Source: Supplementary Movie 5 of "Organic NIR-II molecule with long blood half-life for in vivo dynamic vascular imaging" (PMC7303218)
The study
The authors made a small organic dye, LZ-1105, that absorbs and emits beyond 1000 nm (NIR-II), and inject it into the blood of living mice to film vessels through the skin.

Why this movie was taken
It is the carotid artery test. In an anaesthetised, shaved female ICR mouse, a clot was induced with FeCl3 in the right carotid artery; the left carotid was the normal side. LZ-1105 (5 mg/kg) was injected intravenously, then the clot-dissolving drug rt-PA (50 µL, 0.15 mg/mL). Single panel, neck region, shown in greyscale: brighter means more dye fluorescence (1064 nm excitation, 1400 nm long-pass filter, 300 ms exposure). The normal side appears to be on the left of the image and the treated side on the right, though orientation is not labelled. A fixed yellow arrow points to the right-hand side; its meaning is not stated for the movie. The printed clock runs from 0 to about 895 s, marked × 50; time zero is probably around rt-PA injection, but this is not stated. No scale bar is visible in the frames.

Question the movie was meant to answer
Does the dye signal in the two carotid arteries change after rt-PA, and if so where, when and how?

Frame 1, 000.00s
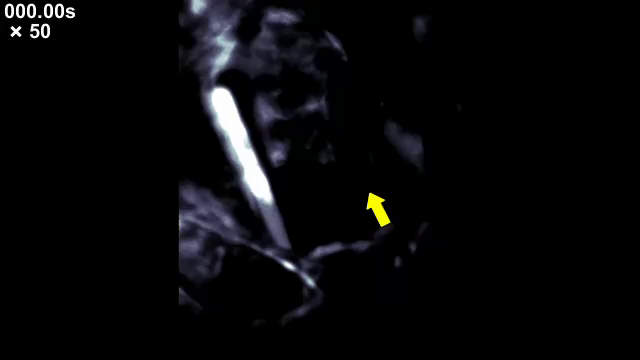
The two common carotid arteries normally carry pulsing blood from the great vessels of the chest up either side of the trachea to the head. On the treated side, FeCl3 injures the vessel wall. In other carotid studies this exposes the blood to a prothrombotic surface, and platelets and fibrin build up until they narrow or block the lumen. rt-PA converts plasminogen to plasmin, which cuts fibrin, so the test is whether lysis reopens the lumen to dyed blood. LZ-1105 reports where dye-carrying blood lies and how much tissue covers it, but not its flow speed.

At clock zero the two sides are strikingly unequal. The presumed normal carotid is filled with dye along a long, straight course. Its lower part is abruptly dimmer, probably because tissue covers it, though less dyed blood there is possible. Its bright stretch looks saturated, which could hide small changes. No matching artery is visible on the arrow side, which fits a clot excluding dyed blood, though a deeper or covered vessel could also look dark. Thin vessels at the base of the neck, one reaching toward the treated side, already carry dye, so the dye has circulated and late arrival alone is unlikely to explain the dark side.

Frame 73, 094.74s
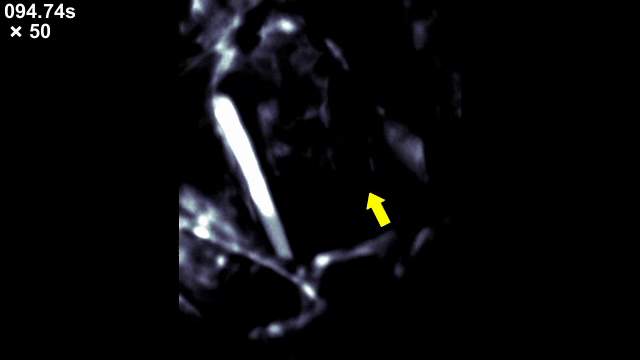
The treated carotid still shows no continuous column of dyed blood, so there is no sign of reopening by about 95 s. Only a faint short streak appears above the arrow. That fits a lumen still blocked, since plasmin must cut through the fibrin before blood can pass and lysis in other thrombosis models usually takes minutes or longer, but a hidden artery would look the same.

The normal carotid stays filled. The neck lies still until about 74 s, then shifts toward the chest and, from about 82 s, jerks back and forth between successive frames, carrying the artery and its bright-to-dim boundary with it. This is more likely deeper breathing or muscle movement, sampled too slowly to follow, than a steady drift.

The dim lower part brightens by about a third within the first 13 s and then holds, while vessels at the base of the neck brighten by about half by 76 s. Dye may still be distributing, or the cover settling. A separate, abrupt change comes between 92 and 95 s: several vessels at the base of the neck brighten on both sides, including the branch toward the treated side, while tissue between the carotids fades. Such a sudden, mixed and widespread change suggests shifted neck position or tissue cover more than clot lysis, though redistributed superficial blood is possible.

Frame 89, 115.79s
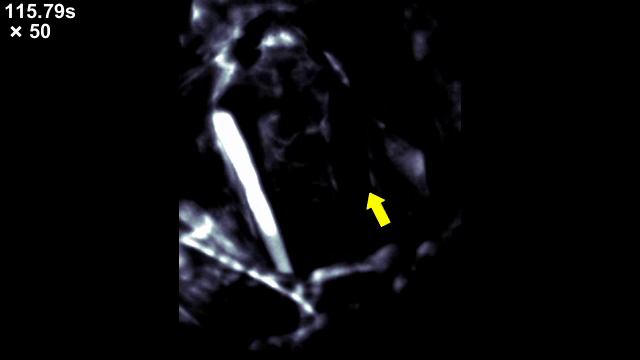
The treated carotid still shows no column of dyed blood, so there is no sign that lysis has reopened it by about 116 s. The faint streak near the arrow is slightly clearer, but it stays short and shifts toward the chest with its surroundings. It could be a small neighbouring vessel as easily as a trace of blood in the injured artery.

The neck as a whole moves slightly headward by 100 s, then mostly toward the chest. The normal carotid stays filled and keeps its total visible length, but its dim lower part lengthens slightly by 100 s and is about a fifth shorter by 116 s as the bright stretch extends. A covering tissue edge that slides a little along the artery would do this; the boundary therefore does not simply travel with the vessel.

The thin vessel at the base of the neck is crisp at 100 s, blurred and dimmer at 105 s, then bright and beaded at 116 s. Such reversals probably reflect breathing or shifts in depth during exposure, not changes in blood content. They weaken my earlier suggestion of redistributed blood, because brightening here need not mean more dye.

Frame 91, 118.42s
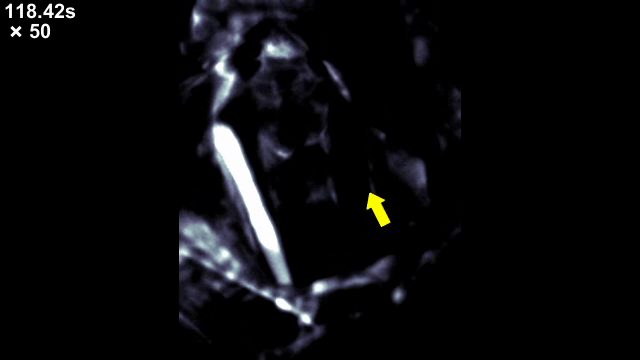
The whole neck slides toward the chest within 2.6 s, but the treated carotid gains no column of dyed blood, so there is still no sign of lysis reopening it. The normal carotid, the tissue between the arteries and the vessels at the base of the neck all move by nearly the same amount. The normal carotid keeps its length and filling, so it is carried along rather than stretched or emptied. Probably a breath or a change in muscle tone pulled the tissue; frames this far apart cannot follow individual mouse breaths.

The faint streak near the arrow moves the same way and dims, which gives no support for blood returning there. Because the arrow is fixed, it now marks slightly different tissue.

At the base of the neck, parts of the thin vessel dim while other spots brighten, including the near end of the branch toward the treated side. This patchiness fits changing depth or tissue cover better than new dye delivery.

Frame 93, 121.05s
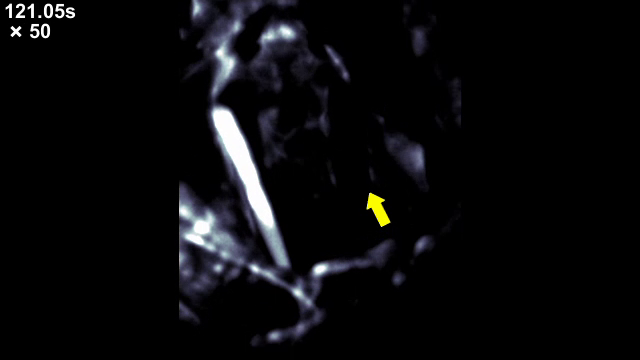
The neck recoils toward the head within 2.6 s, fully reversing the previous slide and going slightly beyond it, while the treated carotid still shows no column of dyed blood. The normal carotid, the branch at the base of the neck and the faint streak above the arrow all move together. Such a quick reversal fits breathing or relaxing muscle, and not lysis, which would change one artery's lumen without shifting its surroundings. The streak looks slightly clearer again but no longer, so its brightness tracks movement rather than steady refilling.

The normal carotid stays filled, but its bright-to-dim boundary moves headward farther than the vessel, lengthening the dim part again. Overlying tissue probably slid back slightly along the artery, the reverse of what happened as the neck moved toward the chest.

At the base of the neck, two bright spots fade while spots farther out and a hooked vessel segment toward the chest brighten. This mixed pattern again suggests changing depth or cover, not dye delivery.

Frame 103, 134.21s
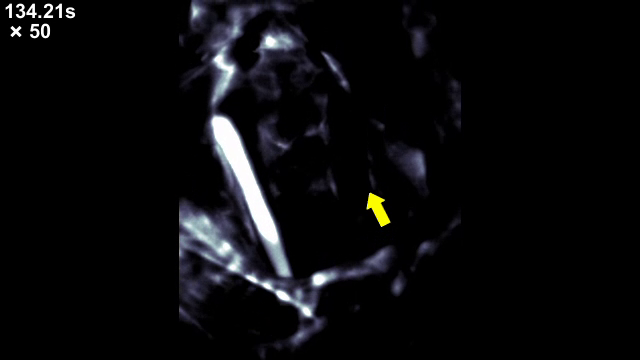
The treated carotid still shows no column of dyed blood at 134 s, so nothing yet indicates that rt-PA has reopened it. The streak above the arrow is slightly clearer but no longer, and it sharpens along with thin structures between the arteries, so improved focus or thinner cover explains it better than returning blood.

The neck edges headward by 126 s, then settles toward the chest by 134 s. The normal carotid stays filled and keeps its overall length, but its dim lower part shortens, lengthens again and then shortens. Blood content would hardly fluctuate that way along one open artery; a tissue edge sliding over it probably would, which strengthens the cover explanation.

At the base of the neck, the thin vessel sharpens into a beaded line while the hooked segment toward the chest fades. The beading also appeared at 116 s and vanished, so it probably reflects uneven cover or focus rather than clots or local narrowing.

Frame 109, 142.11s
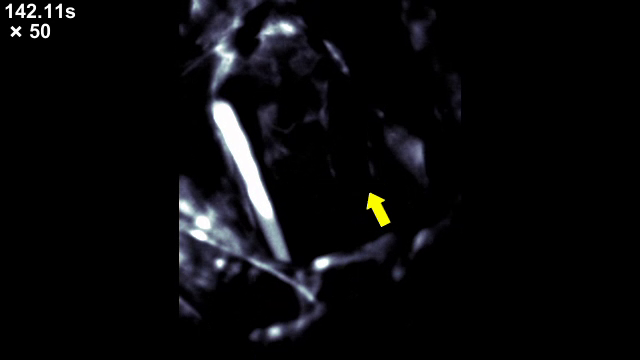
The treated carotid still shows no column of dyed blood at 142 s, so there is no sign that rt-PA has reopened it. The streak above the arrow rides headward with its surroundings without lengthening, so it now sits farther from the fixed arrow and gives no evidence of refilling.

The neck dips toward the chest by 137 s, then slides headward over the next 5 s. The normal carotid stays filled and keeps its length, but its dim lower part lengthens, mostly in the last step. As at 121 s, headward movement comes with a longer dim part and a brighter hooked vessel toward the chest. That repeated pairing suggests one shift in tissue position changes the cover over both, rather than blood moving between them.

The beaded vessel at the base of the neck becomes a smooth thin line, further evidence against fixed clots or narrowings, while lateral spots brighten and tissue between the carotids fades. These opposite changes again favour altered depth or cover over new dye delivery.

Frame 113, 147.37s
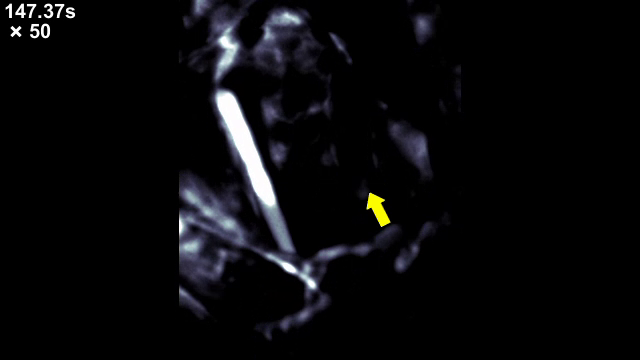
The treated carotid still has no column of dyed blood at 147 s, so there is no clear sign that rt-PA has reopened it. A faint, diffuse patch does appear beside the arrow tip by 145 s and remains at 147 s, and it could be a first trace of dyed blood near the clot. Similar patches emerge between the arteries over the same interval, but those were already visible at 0–76 s, before the neck changed posture, whereas the place beside the arrow was empty then. Restored depth or cover therefore explains the patches between the arteries better than it explains this one. A growing, vessel-shaped signal would still be needed to show lysis. The streak above the arrow rides headward without lengthening.

The neck keeps sliding headward in both steps, and the normal carotid moves with it, still filled, its dim part only slightly longer. The hooked vessel toward the chest fades this time, so the pairing I proposed between headward movement and its brightening does not hold.

At the base of the neck, the near end of the branch toward the treated side and the lateral spots dim, while the medial thin vessel brightens. By 147 s the vessels have largely regained the pattern they had before about 92 s, which favours the neck returning to its earlier posture over new dye delivery.

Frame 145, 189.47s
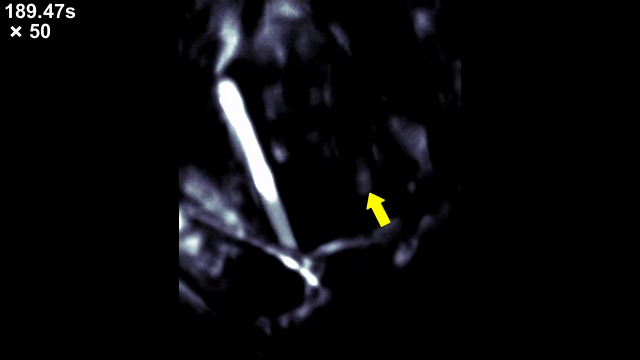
The treated carotid may be starting to readmit dyed blood. The faint patch beside the arrow tip brightens gradually from 153 to 184 s and lengthens along the neck, parallel to the streak but nearer the midline. The normal carotid, the tissue between the arteries and the branch at the base of the neck hold nearly steady over that period, so altered depth or cover now looks less likely still. A local, progressive gain is what plasmin would produce by cutting fibrin and opening a small channel, though dye leaking through the injured wall or slowly thinning local cover could look similar. The patch is still short and joins no column toward the chest or head, so the frames do not show through-flow or the direction of filling.

Between 184 and 189 s the neck jerks headward, most strongly near the head, and vessels there smear. Some of the patch's last lengthening is therefore probably motion blur. The normal carotid stays filled.

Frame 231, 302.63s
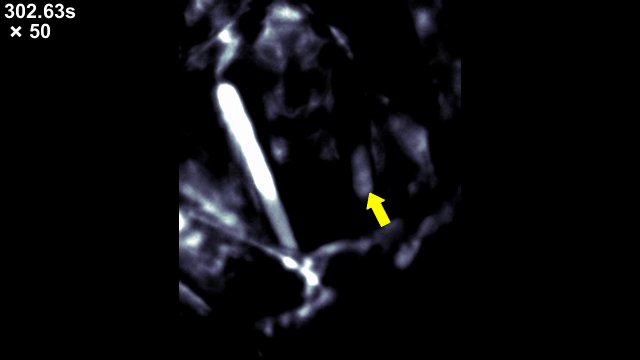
The treated carotid now shows its strongest sign yet of readmitting dyed blood. The patch beside the arrow tip grows into a smooth, rod-shaped segment, mostly by extending headward to about 247 s and then more slowly to 302 s, brightening along its whole length. Its signal is about four times that at 205 s. Its straight, narrow outline now looks like an arterial lumen, although it is only about half to two-thirds as wide as the normal carotid's bright column. Plasmin progressively cutting fibrin would widen and lengthen such a channel, whereas dye leaking through the wall should spread with a less defined edge.

The neck barely moves after 208 s, and the normal carotid keeps its length and dim-part boundary. The segment did not shrink once the blur cleared, so motion blur was not the main cause of its earlier lengthening. The upper part of the streak beside it doubles in brightness and lateral vessels gain by about half, while vessels at the base of the neck gain only about a tenth. Thinning cover or a rise in dye on this side may therefore contribute, but the segment gains most.

The segment remains much dimmer than the normal artery and joins no visible column at either end. Refilling is therefore probably partial, and through-flow is not shown.

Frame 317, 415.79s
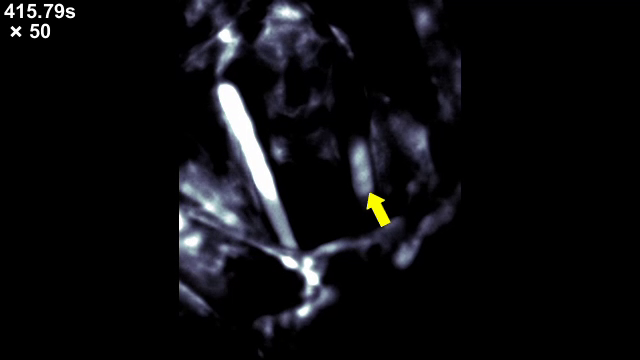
The treated carotid continues to take up dyed blood. The rod-shaped segment brightens modestly to about 358 s and more strongly by 379 to 416 s, while its head end advances and its chest end stays near the arrow tip; overall its signal more than doubles. The neck is almost still and the normal carotid, though saturated, keeps its length and dim lower part, and vessels at the base of the neck gain only about a tenth. The rise is therefore not general, and progressive fibrin lysis enlarging the channel is the likeliest cause.

The neighbouring streak is an exception, because it brightens almost as much, roughly doubling in its upper part. It may be a small vessel refilling alongside the artery, dye leaking from the injured wall, or thinning cover over the treated side. The last of these could also add to the segment's gain.

The segment brightens unevenly along its length, perhaps from residual clot, perhaps from uneven cover. Its fixed chest end does not prove a block: cover like that over the normal carotid's lower part could hide an inflow this dim. Blood could also enter from the head through collaterals, so headward growth does not establish flow direction, and reopening still looks partial.

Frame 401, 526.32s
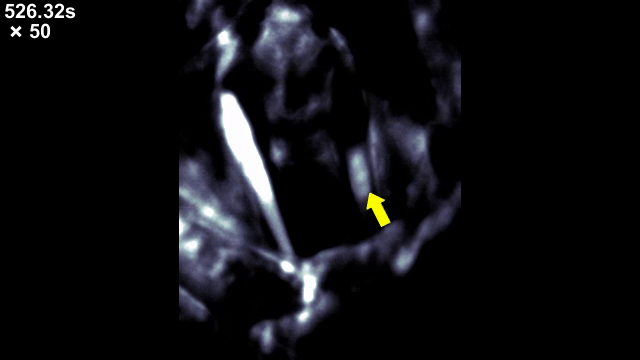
The treated carotid probably takes in a little more dyed blood before neck movement obscures it. Its rod-shaped segment changes little to about 453 s, then its head end becomes clearly brighter by 489 and 508 s, when the neck is back almost where it was at 416 s. The segment does not lengthen and still joins no visible column, so further lysis may be widening an already open stretch, while the uneven gain leaves local cover possible. Reopening still looks partial.

The segment dims at 471 s, recovers by 489 s, and dims again at 526 s. Both times thin vessels elsewhere blur or fade, and at 526 s the neck has also moved toward the chest. Breathing or muscle movement therefore explains these dips better than re-clotting, though the last one has no recovery frame yet.

The normal carotid stays filled. At 526 s its bright stretch shortens, mostly at the head end, and bulges midway, probably from altered cover or depth rather than blood loss.

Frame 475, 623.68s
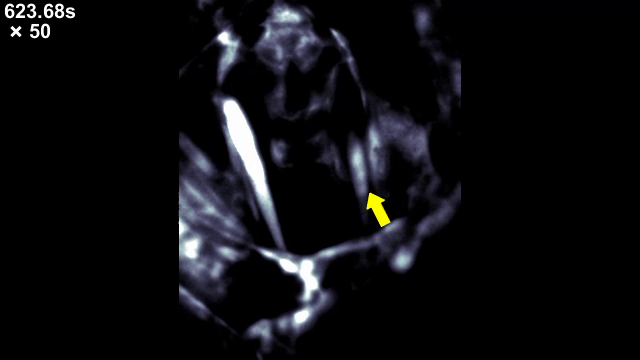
The treated carotid briefly takes in a burst of dyed blood and then loses it. Its segment recovers by 529 s, supporting movement rather than re-clotting as the cause of the dip at 526 s. Between 542 and 547 s it brightens by about 40% and nearly saturates, while the neck scarcely moves and the normal carotid's lower part and the neck-base vessels do not brighten. A gain so fast and so local fits a channel suddenly giving way, or clot shifting, inside this artery.

Between 550 and 553 s the segment loses about two-thirds of its signal, just as the neck jerks toward the chest. It recovers only partly by 555–563 s and then stays slimmer and dimmer to 624 s, while its neighbouring streak keeps its gain. The channel may have partly re-closed; in mouse carotids injured with FeCl3, reocclusion was more frequent at lower rt-PA doses [PMC3832438]. But tissue position changed too: the normal carotid's bright area shrinks by about a quarter between about 530 and 566 s and its sharp bright-to-dim boundary becomes a taper, so altered cover or depth probably adds to the lasting loss.

A faint tail appears chestward of the segment, past the arrow tip, from about 530 s. It brightens and fades with the burst, so it is probably a deeper stretch of the same lumen, but it reaches no visible source and through-flow remains unproven. On the headward side the streak nearly joins a thin vessel that becomes visible over the same period.

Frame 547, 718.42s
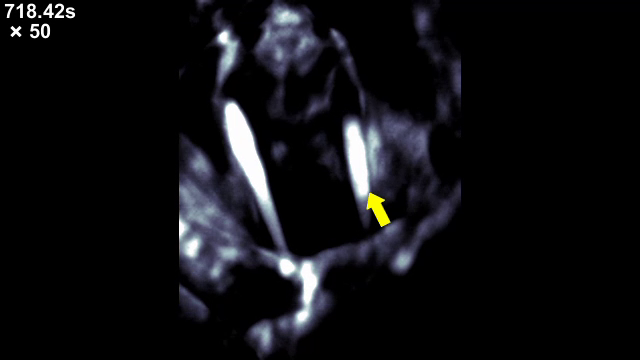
The treated carotid takes in much more dyed blood in fits and starts and then stays filled, the strongest evidence so far that its lumen is reopening. Its segment is roughly steady until 668 s, brightens sharply and extends headward at 671 s, falls most of the way back by 674–676 s, surges again by 682 s, dips at 684 s, and is bright in every frame from 689 s, filled almost to its full width by about 695 s. The neck is displaced equally at 676 and 682 s, yet the segment is nearly twice as bright at the second, and the normal carotid changes little. Shifting cover or a general dye rise therefore explains these swings poorly. They look like an unstable channel that opens, partly closes and reopens before holding, much as the short burst near 547 s may have been a failed opening. Plasmin has probably weakened the fibrin until blood pressure opened a wider channel or dislodged clot, though no fragment is visible.

The bright column dims near the arrow tip, at about the level where the normal carotid dims, so similar overlying tissue may hide the chestward inflow. The faint tail continuing there brightens and fades with the column, which supports one connected lumen, but it reaches no source. Both arteries look saturated, so equal filling and restored flow are not shown. Blurring at the neck base at 639 and 718 s probably reflects movement.

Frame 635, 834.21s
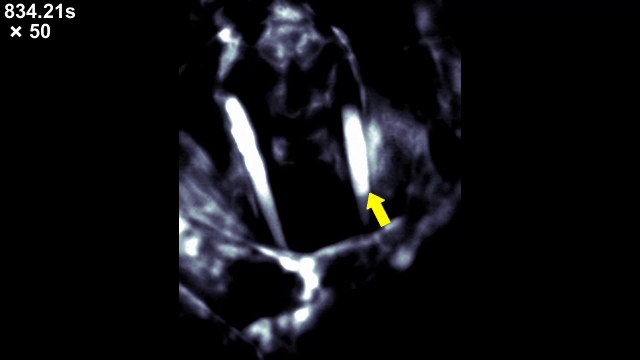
The treated carotid keeps its dyed blood through 834 s, so the reopened stretch shows no sign of blocking again. Its bright column widens slightly and extends a little headward by about 737 s, then nearly levels off. It also looks slightly fuller at 758 and 816 s than at 718 s, although the neck is similarly blurred in all three, so a small real gain is likely. Plasmin may have cleared a little more fibrin before the accessible clot ran out, but saturation could hide further filling.

The vessels at the neck base repeatedly blur and sharpen, probably because frames catch different phases of breathing. The normal carotid looks broader when they blur and slimmer when they sharpen, so its changing width probably reflects motion or depth rather than dilation. The treated column stays filled in both states, which argues against shifting cover as its cause.

The faint tail toward the chest still reaches no visible source. Lasting refilling is therefore well supported, but through-flow is not shown.

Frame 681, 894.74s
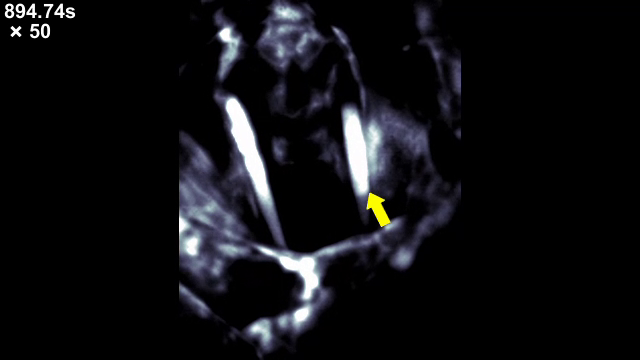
The treated carotid holds its dyed blood to the end of the movie at 895 s, with no clear further gain and no sign of re-clotting. Its filled segment keeps its length, and any slight loss near the arrow tip is within frame-to-frame variation. Lysis in the visible stretch has probably reached a plateau, though saturation could still hide small changes. The normal carotid also stays filled.

The vessels at the neck base blur at 845 s, less so at 874 s, and return each time to the same sharp pattern. Such full reversal supports breathing or brief muscle movement rather than changing blood content.

Over the whole movie, the treated side gained dyed blood slowly from about 145–150 s, in a short-lived burst at 542–550 s, and then unsteadily but lastingly between about 668 and 695 s, while the normal side stayed filled. That fits fibrin lysis by rt-PA. Spontaneous reopening cannot be excluded without an untreated clot: in another mouse carotid study, clots made with 30–40% FeCl3 usually reopened unaided within 150 minutes, whereas those made with 50% did not [PMC3832438]. The faint chestward tail still reaches no visible source, so restored through-flow remains unproven.

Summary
The common carotids carry blood from the chest to the head. FeCl3 injury promotes a platelet-fibrin clot that can block one; rt-PA generates plasmin, which cuts fibrin. LZ-1105 shows where dyed blood lies, dimmed by covering tissue, but not how fast it flows.

At 0 s the presumed normal carotid was already filled, while no matching column was visible on the treated side. Through about 142 s only a modest early rise in signal at the neck base, neck movement and shifting tissue cover were evident. A faint patch beside the arrow tip appeared by 145–147 s, where the same place had been empty at 0–76 s with the neck in the same posture. It became a rod-shaped, partly filled segment by 247–302 s and strengthened to about 508 s. At 542–550 s it nearly saturated in a brief burst, then lost about two-thirds of its signal by 553 s as the neck jerked, and stayed slimmer and dimmer to about 668 s. Between 668 and 695 s it filled in steps, twice slipping back, then stayed filled to 895 s. Progressive fibrin lysis with an unstable channel before lasting reopening is the likeliest explanation. The normal carotid stayed filled throughout.

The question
The movie partly answers the question. It clearly shows the treated carotid gaining dye signal after clock zero: compare 0 and 121 s (no column), 189 s (faint patch), 508 s (partly filled), 547 s (burst), 566 s (dim again) and 895 s (bright column). The lasting rise falls between 668 and 695 s. The gain begins near the arrow tip and extends mainly headward. The normal carotid shows no sustained gain. Its bright area shrinks by about a quarter between about 530 and 566 s and stays smaller, probably because the neck's posture or cover changed; saturation could hide other changes.

The movie does not prove that rt-PA caused the change: injection time is unstated and no untreated clot is shown. The stated dose is 7.5 µg, about 0.3 mg/kg if the mouse weighed 25 g. With 50% FeCl3 in another mouse carotid study, rt-PA, given as a bolus plus infusion, restored flow significantly at 7.2 mg/kg and saline did not, but clots made with weaker FeCl3 often reopened unaided [PMC3832438]. Nor does the movie show through-flow, because the faint chestward tail reaches no visible source.

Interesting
1. The treated artery fills slowly, then in bursts that partly reverse, then lastingly. Frames at 676 and 682 s, with the neck equally displaced, differ nearly twofold, so I am confident those swings are inside the artery. The loss at 553 s is less certain, because the neck moved too. Fibrin may weaken until pressure opens a channel that platelets or shifting clot briefly re-close. Labelled fibrin and platelets, unsaturated imaging and a saline control would test it.

2. The filled segment grows headward with no visible inflow. The chestward tail brightens and fades with it, which suggests one connected lumen. Blood may enter from the chest beneath covering tissue, or from the head through collaterals. My confidence in either route is low. Doppler, or a second dye bolus filmed faster, would show direction; briefly clamping either end would test the source.

3. Beside the treated segment, the upper part of the neighbouring streak brightens about twelvefold from 184 to 895 s, far more than the neck-base vessels, which gain about a third over the same period. It did not fall when the segment dimmed at 553 s, so light scattered from the segment is not its main source, though it may add to the late rise. Branches may be reperfusing, the injured wall leaking, or local cover thinning; confidence in each is low. Vessel-wall histology, a large permeability tracer and a sham-injured side would help separate these.

